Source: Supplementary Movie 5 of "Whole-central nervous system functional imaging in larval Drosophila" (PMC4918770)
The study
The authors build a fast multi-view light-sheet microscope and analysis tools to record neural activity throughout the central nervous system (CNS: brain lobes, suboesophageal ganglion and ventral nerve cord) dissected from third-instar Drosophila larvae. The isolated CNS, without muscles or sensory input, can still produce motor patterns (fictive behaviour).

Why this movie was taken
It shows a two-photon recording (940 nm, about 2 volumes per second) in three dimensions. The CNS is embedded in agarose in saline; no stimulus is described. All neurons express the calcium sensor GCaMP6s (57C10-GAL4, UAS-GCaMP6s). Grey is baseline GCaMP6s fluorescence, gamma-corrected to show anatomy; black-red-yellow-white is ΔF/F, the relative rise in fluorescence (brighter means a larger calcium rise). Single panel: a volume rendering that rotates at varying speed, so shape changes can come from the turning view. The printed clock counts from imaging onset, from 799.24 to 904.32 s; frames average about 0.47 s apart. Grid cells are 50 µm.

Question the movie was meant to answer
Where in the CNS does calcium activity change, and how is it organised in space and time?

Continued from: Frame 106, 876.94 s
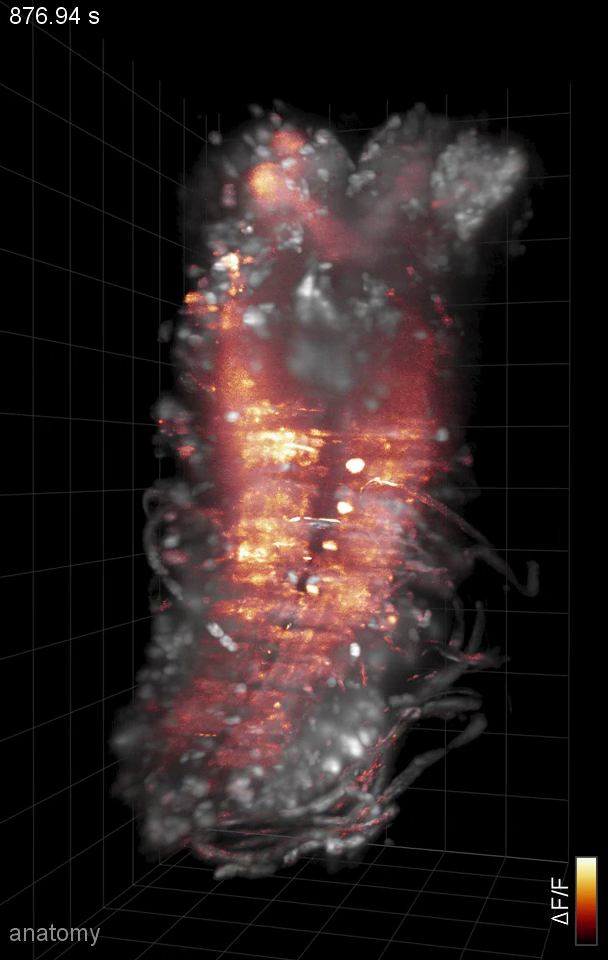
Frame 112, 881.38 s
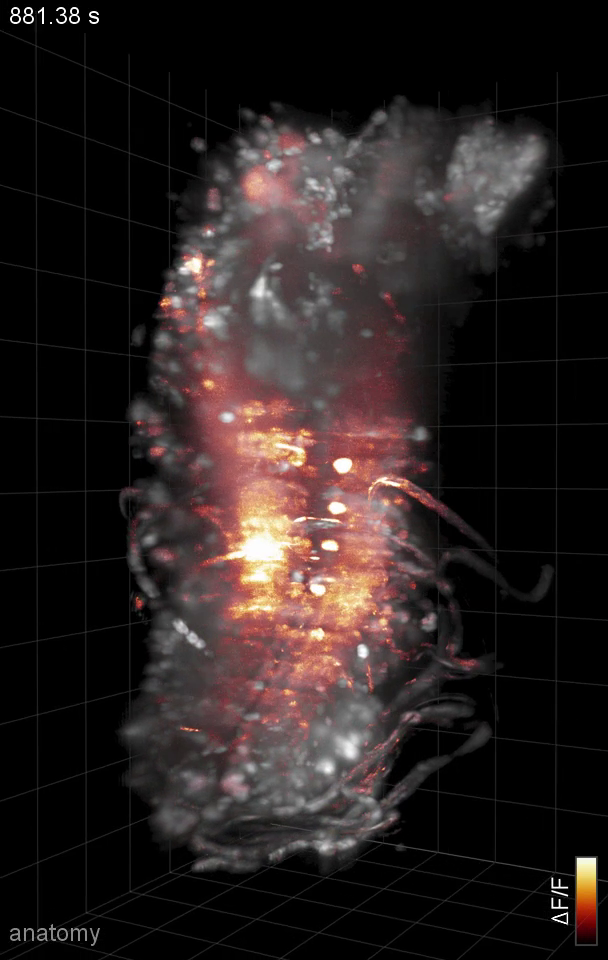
A focal, one-sided burst breaks into the end of the anterior bout. Neuropil calcium in the front and middle segments stays on a plateau until about 879 s. The front then slips modestly by 880.6 s, the middle barely falls, and the tail fades in place toward baseline. With no moving peak over these seconds, the front and middle circuits are probably still being driven together. By 881.4 s, within one sampled step, roughly one middle segment saturates on the active-lobe side and the segments just behind it brighten more weakly, while the opposite side barely responds.

A process running outward from this hotspot lights up with it, probably motor axons, so the burst likely reaches output. The same side dominated the first wave, suggesting a locally more excitable circuit or weaker inhibition there.

The nerve base on the opposite side stays bright throughout, suggesting separate motor output. The lobe's basal neuropil has been fading, so no brain surge evidently triggers the burst.

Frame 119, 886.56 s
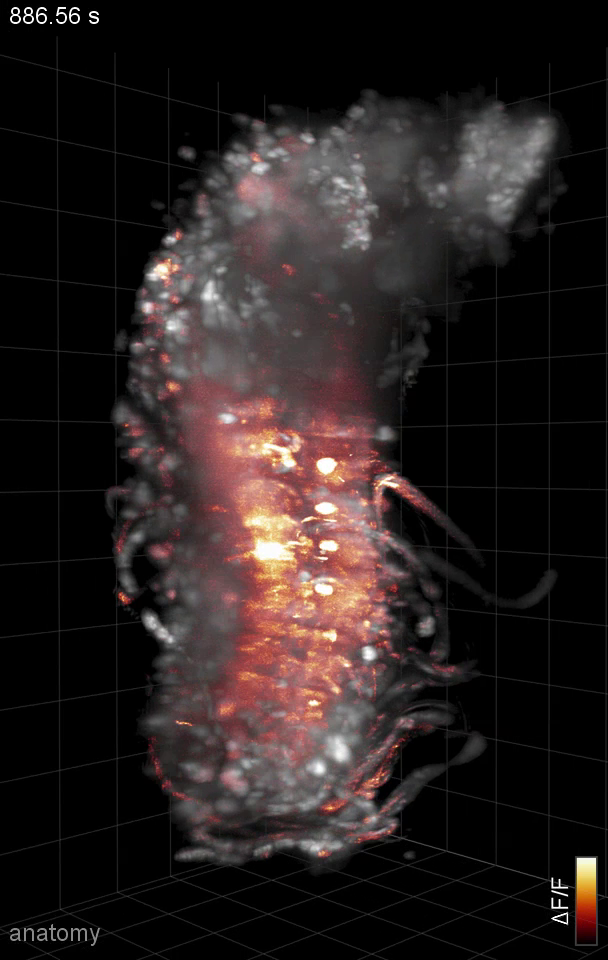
The cord runs a backward-crawling-type wave: the peak of neuropil calcium moves from the middle segments to the tail in about 2 s, with each active segment probably exciting the one behind. What I called a focal, one-sided burst now looks like the start of this wave. On the active-lobe side, bright neuropil extends tailward from the hotspot by 882.1 s and reaches posterior segments by 882.9–883.6 s. The opposite side is weaker at first but its peak lies further back, so the two sides appear loosely coupled, not locked. In other isolated larval CNSs, left-right asymmetric activity accompanies backward waves more often than forward ones (PMC4637366).

The process beside the hotspot fades as nerves on both sides of the tail brighten, probably as motor output shifts backward. The front neuropil dims by roughly a quarter to a third as the wave enters the tail, though some structures near its midline flare at 882.9–883.6 s. It then recovers on both sides by about 886 s while the posterior segments fade in place. Drive to the front was therefore probably interrupted, perhaps by inhibition linked to the wave, and then briefly resumed, without a headward-moving peak. The hotspot stays brightest, through residual firing or slow calcium clearance. The brain lobe fades without a surge, so propagation probably relies on cord circuits.

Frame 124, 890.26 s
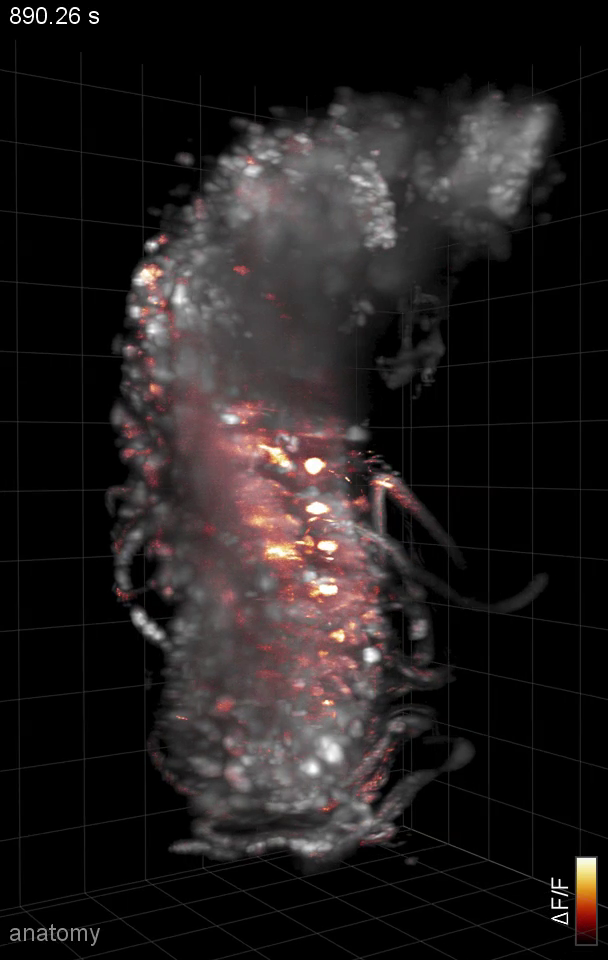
The cord is relaxing after the backward-type wave, and no segment starts a new one. Neuropil calcium falls in place from the front to the posterior cord, with little left near the tail by 890 s. The absence of a moving peak suggests that firing has largely stopped across segments and the remaining signal is mostly calcium clearing. The hotspot on the active-lobe side shrinks and dims along with its neighbours, though it stays the brightest neuropil. This favours slow clearance from a higher peak over the residual firing I also considered, although weak firing could persist.

The posterior nerves dim, so motor output there has probably ended; the anterior nerve base fades less. The repeated cell bodies beside the midline remain saturated, again outlasting the surrounding neuropil as they did after the first wave, consistent with slow somatic clearance. The active lobe's basal neuropil also fades, giving no sign of descending drive to restart the cord.

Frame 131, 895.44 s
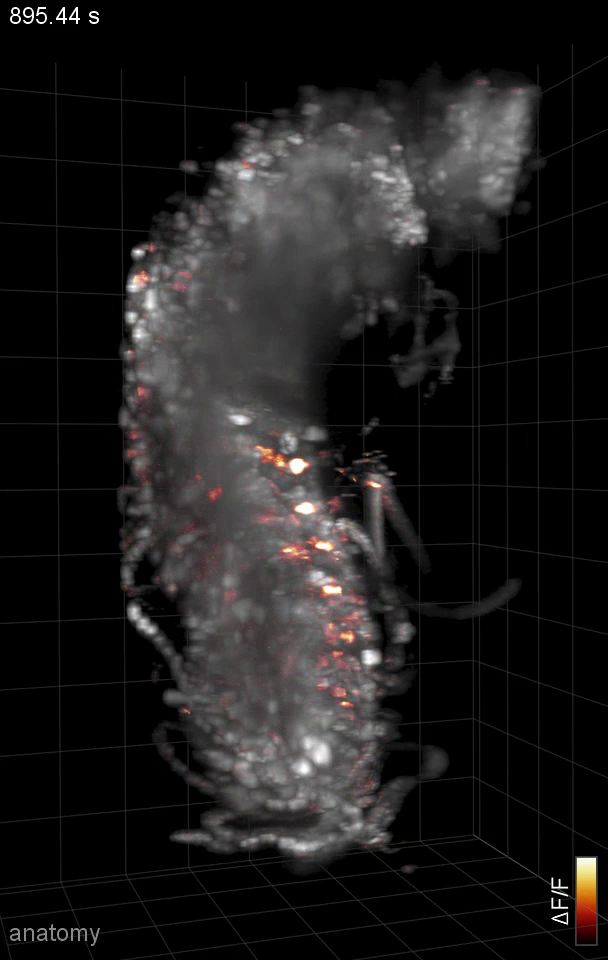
The motor network drops into a second pause, with neuropil in nearly every cord segment returning close to baseline. Calcium falls in place, mostly between about 891 and 894 s, and no new peak forms at either end. The hotspot that led the backward-type wave shrinks to a small remnant, further support for slow clearance from a higher peak. This decline takes roughly 10 s from the wave's arrival in the tail, shorter than after the first wave. The front segments' brief recovery near 886 s did not grow into another bout, so the remaining signal is probably mostly calcium clearance and GCaMP6s decay.

The row of cell bodies beside the midline still stands out, its front members saturated while the neuropil around them has gone dark. They again fail to sustain activity in the circuit. The anterior nerve's signal retreats to its base, and the posterior nerves are almost silent, so motor output has probably stopped. The active lobe's faint basal signal disappears by about 892 s, leaving no visible brain drive for a restart.

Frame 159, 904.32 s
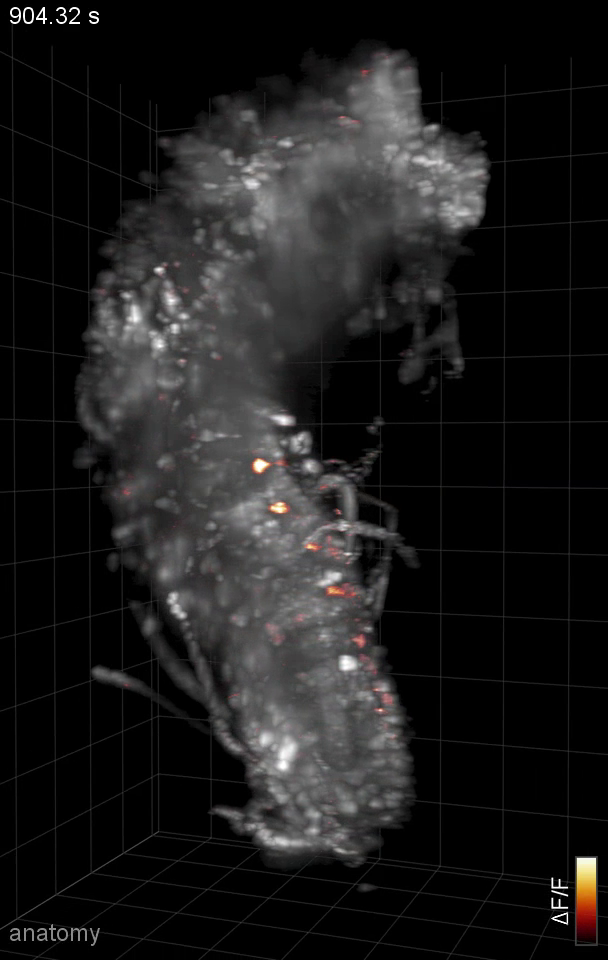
The motor network stays in its second pause to the end of the recording, with no new bout in any cord segment. The last remnant of neuropil calcium beside the foremost midline cell body shrinks by about 899 s and is essentially gone by 902 s. The anterior nerve base also dims to near baseline, so firing in its axons has probably stopped. The brain lobes show only scattered faint spots, with no sign of drive to restart the cord.

The midline cell bodies now decline too, the posterior ones furthest, while the foremost stay bright about 18 s after the backward-type wave. This repeats their slow fade after the first wave, again favouring slow somatic calcium clearance or tapering firing over sustained activity. The front ones may simply have started from a higher peak.

The earlier silence lasted over 20 s, so the lack of a restart here is not unusual. The clock stops at 904.32 s while the view keeps turning, so the later shape changes are not activity.

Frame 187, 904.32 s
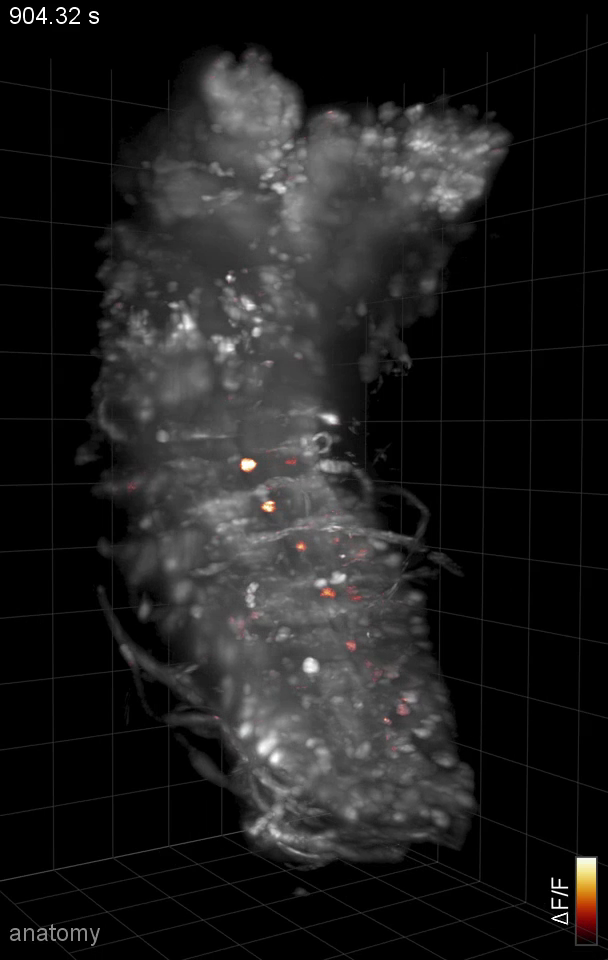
The system does not change here: the clock stays at 904.32 s, so no physiological time passes and only the view turns. The new angle confirms that the second pause spans the whole CNS. Both brain lobes now stand apart and show only a few faint, cell-sized spots, and neither the cord's neuropil nor its nerves show a sustained calcium signal. The quiet is therefore not just a region hidden from view.

The turn also shows where the persistent cell bodies sit: near the dorsal surface of the cord, each a little to one side of the midline, the side opposite the more active brain lobe. At least the foremost one, and another further back, has a much fainter partner at a similar level across the midline. This supports the early description of pairs, with the members on one side now holding most of the calcium. Their dorsal, paired position argues against the octopaminergic unpaired median neurons, whose cell bodies lie in the ventral cortex (PMC2268740). Dorsal motor neurons or interneurons are more plausible, though no marker here identifies them. The remaining calcium falls off from front to tail, probably reflecting larger peaks or slower clearance in front segments that took part in the longer anterior bouts.

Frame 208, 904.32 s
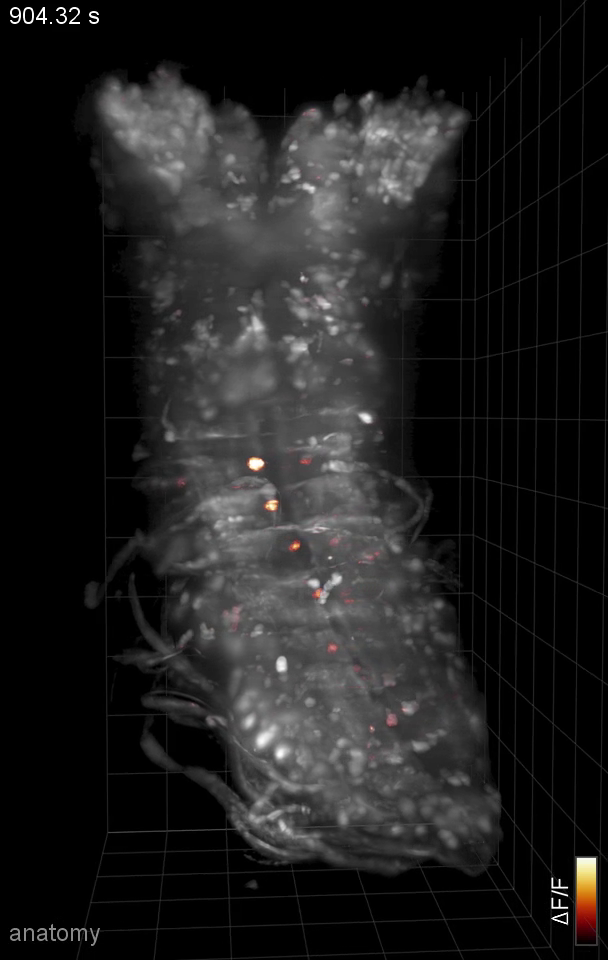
The system stays frozen at 904.32 s, so no physiological time passes and nothing here counts as activity or its decay. The nearly symmetric view, with both brain lobes and both sides of the cord exposed, supports the earlier reading of a CNS-wide pause. Neither lobe, nor the region joining them to the cord, shows more than faint, isolated spots, and the segmental neuropil and nerves carry no sustained calcium signal.

The persistent cell bodies keep their front-to-tail gradient and run along the cord just to one side of its midline. Weaker spots sit across the midline from the foremost cell and from another further back, as expected of bilateral pairs whose two members hold very different amounts of calcium. The dimmer partners probably fired less or cleared their calcium sooner. One frozen moment cannot tell slow clearance from low-level firing.

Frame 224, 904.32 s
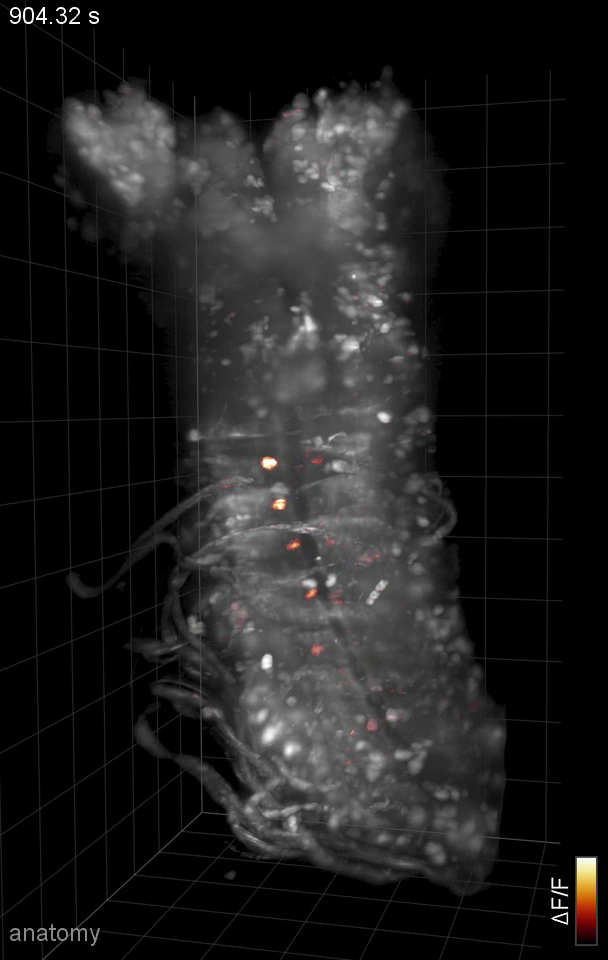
The CNS shows no new activity: the clock is still held at 904.32 s, so the recording ends in the second pause and only the viewing angle changes. From this side, the lobes, the region joining them to the cord, the segmental neuropil and the nerves on both flanks still carry only isolated, weak spots.

The persistent cell bodies keep the same front-to-tail gradient as the view turns. The row stays to one side of the dark midline seam, and the faint partners of the foremost cell and of one further back stay on the other, so the offset is real rather than an effect of depth, and one-sided activity in paired dorsal neurons remains the best reading. The neurons' graded leftover calcium is the clearest trace of the last bout, but this single moment cannot tell whether any still fire or when the cord would restart.

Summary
The isolated larval CNS generates fictive motor patterns without muscles or sensory feedback. Segmental cord circuits recruit one another, probably through local excitation balanced by inhibition, and drive motor axons in the nerves. Activity came in two episodes separated by silence. In the first, front and middle segments became active together (about 799–802 s), the tail ignited after 803 s, and a forward-type wave moved headward (805–810 s), reaching the front only as a small step before the cord relaxed. Calcium then cleared, leaving the motor network near baseline from about 831 s until it began to recover near 859 s. A bilateral anterior bout (865–868 s) was again followed by tail ignition (871–872.5 s), but this time no wave followed: the tail and the segments just ahead of it faded together while the front, then the middle, strengthened again (874–877 s) and held to about 879 s. A one-sided burst at 881.4 s opened a backward-type wave that reached the tail by about 883.6 s, while the front dimmed and then briefly recovered. The neuropil was near baseline by 895 s, and a second pause lasted to the end. Cell bodies beside the midline stayed bright well after each wave.

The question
The movie answers this partly. Where activity changes is clear: mainly in segmental cord neuropil, with nerves, repeated cell bodies beside the midline and, more weakly, one brain lobe. Its organisation in time is also visible. Anterior bouts recruit several segments nearly together (802.20, 868.06, 876.94 s), the tail can ignite as a unit (805.16, 872.50 s), a peak moves headward once (805.16–809.60 s) and tailward once (881.38–886.56 s), and cord-wide pauses intervene (831.06–851.78, 895.44–904.32 s). The active lobe's basal neuropil rises with the anterior bouts but does not surge with either wave. Slow GCaMP6s decay and the 0.74 s steps of the printed clock blur fast order, and the turning view limits left-right and brain-cord comparison. The movie cannot show which neurons drive the waves, or whether brain activity leads or follows.

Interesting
First, dorsal cell bodies beside the midline, repeated along the cord, fade over tens of seconds, foremost last (820.70, 890.26, 904.32 s). Some have partners across the midline, and here the members opposite the more active lobe hold calcium longest. The slow fade is clear. Identity is a guess: their dorsal, paired position argues against octopaminergic unpaired median neurons, which lie ventrally (PMC2268740), and dorsal motor neurons or interneurons fit better. Labelling dorsal motor neurons and patch recording would test both identity and whether they keep firing.

Second, the tail ignited abruptly within about 5 s of both anterior bouts, without a bright peak passing through the middle segments, yet only the first ignition launched a forward wave. Joint posterior activity without a wave is also known in other isolated larval CNSs (PMC4637366). Long descending axons may trigger a tail circuit with its own threshold, or the timing may be coincidental with two events; my confidence is moderate to low. Posterior segments can make waves alone after anterior ones are removed (PMC4637366), so cutting the cord midway should uncouple tail ignition from anterior bouts rather than abolish it.

Third, the same cord side dominated the first wave and the 881 s burst, on the side of the more active lobe. Earlier stretches of the same recording show a hotspot in the same place, so the bias is stable in this preparation. It could reflect uneven excitability, shared drive, dissection damage or imaging depth. In other work, left-right asymmetry of fictive activity falls when the brain is removed and disappears without the suboesophageal ganglion (PMC4637366). My confidence in a biological cause is low. Recording more preparations from both sides, then removing the lobes, would separate these.

